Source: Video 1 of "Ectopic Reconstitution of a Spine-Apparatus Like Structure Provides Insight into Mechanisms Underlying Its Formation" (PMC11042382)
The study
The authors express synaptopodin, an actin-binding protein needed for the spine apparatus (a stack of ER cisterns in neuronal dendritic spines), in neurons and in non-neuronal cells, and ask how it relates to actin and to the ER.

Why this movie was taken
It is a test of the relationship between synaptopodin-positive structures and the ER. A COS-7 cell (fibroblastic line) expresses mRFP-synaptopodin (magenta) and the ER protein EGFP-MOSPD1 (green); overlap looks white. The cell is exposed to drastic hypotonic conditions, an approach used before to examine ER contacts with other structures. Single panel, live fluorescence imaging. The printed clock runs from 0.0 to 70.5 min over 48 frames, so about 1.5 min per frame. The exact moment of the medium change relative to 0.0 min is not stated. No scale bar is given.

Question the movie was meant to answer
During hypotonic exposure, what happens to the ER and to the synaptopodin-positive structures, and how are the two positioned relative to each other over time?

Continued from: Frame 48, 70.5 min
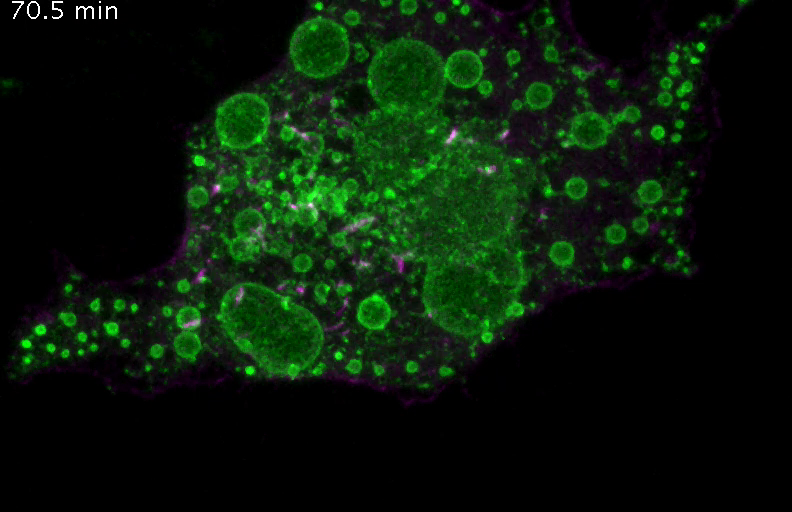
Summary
The ER of this COS-7 cell starts as one continuous membrane network, with actin-binding synaptopodin rods among or on it (0.0 min). Under hypotonic exposure, probably as water enters the lumen, fine polygons coarsen from the first 1.5 min to 6 min. By 9 min the ER has become large cisternae beside the nuclei and small MOSPD1-rimmed vesicles at the periphery, many still joined by thin strands. Between 10.5 and 12 min the large compartments turn angular and scalloped, and they stay slack to 39 min, with peripheral bodies becoming ragged chains and little change in projected area; water loss is likely but not shown directly. A focus change at 37.5 min and a sideways jump of the whole cell at 39 min precede a second swelling, which begins by 40.5 min. Small bodies are mostly round by about 43.5 min, while large cisternae keep relaxing towards spheres or ellipses until 70.5 min. Most synaptopodin rods persist, keeping their places and angles with only small shifts; most disappearances followed focus changes. The cell outline barely changes.

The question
The ER vesiculates, slackens and swells again, while most synaptopodin structures remain as rods on or against ER membrane. The movie answers clearly that the rods survive and stay paired with ER: MOSPD1 in the rods exceeds that in the same shapes moved a short way aside by about 20% at the start, 55% at 9 min, 70% at 40.5 min and 45% at the end, so the pairing stands out more once the crowded ER has broken up. It answers only partly whether they are physically attached. The best single cases are the tail rod on a small vesicle, where ER is sparse (9 to 70.5 min); the rod between the nuclei, part of it at the base of a vesicle at 9 and 40.5 min and again beside a dome at 55.5 min; and the short rod beyond the right-hand nucleus, which lies in open cytoplasm yet keeps two to three times the MOSPD1 around it. Against a universal contact, the Y-shaped assembly has patchy MOSPD1 and no excess at the end. Attachment is the likeliest explanation, but molecular contact is not resolved.

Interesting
1. The ER slackens and reswells. The focus and position jumps just before reswelling suggest an unrecorded medium exchange for the second round; the slackening at 10.5–12 min has no such jump. Volume recovery is one candidate, but in other work COS-7 cells in water swelled steadily over 10 min, whereas U-2 OS cells recovered (PMC6733880). I am confident of the shape cycle, not its cause. Timed perfusion with a volume dye and a luminal ER marker, with and without VRAC chloride-channel block, would test this.

2. Several large cisternae swell twice at the same sites, beside the nuclei and near the tail (9 and 48 min). They may stay as distinct compartments while slack, or be held by anchors. I am fairly confident of the positions, not the mechanism. In other work, a luminal protein stopped exchanging between swollen ER units and regained mobility after return to medium (PMC6733880). Photoactivating a luminal marker in one cisterna would show whether it stays separate here.

3. Most peripheral vesicles lack rods, whereas most rods carry ER, and a rod on the tail cisterna hardly moves as that cisterna's end retracts past most of its former length. Contacts may be confined to certain ER sites and the rods anchored by actin. I am moderately sure of the pattern. Tests are volume imaging or correlative electron microscopy, and acute actin depolymerisation before swelling.

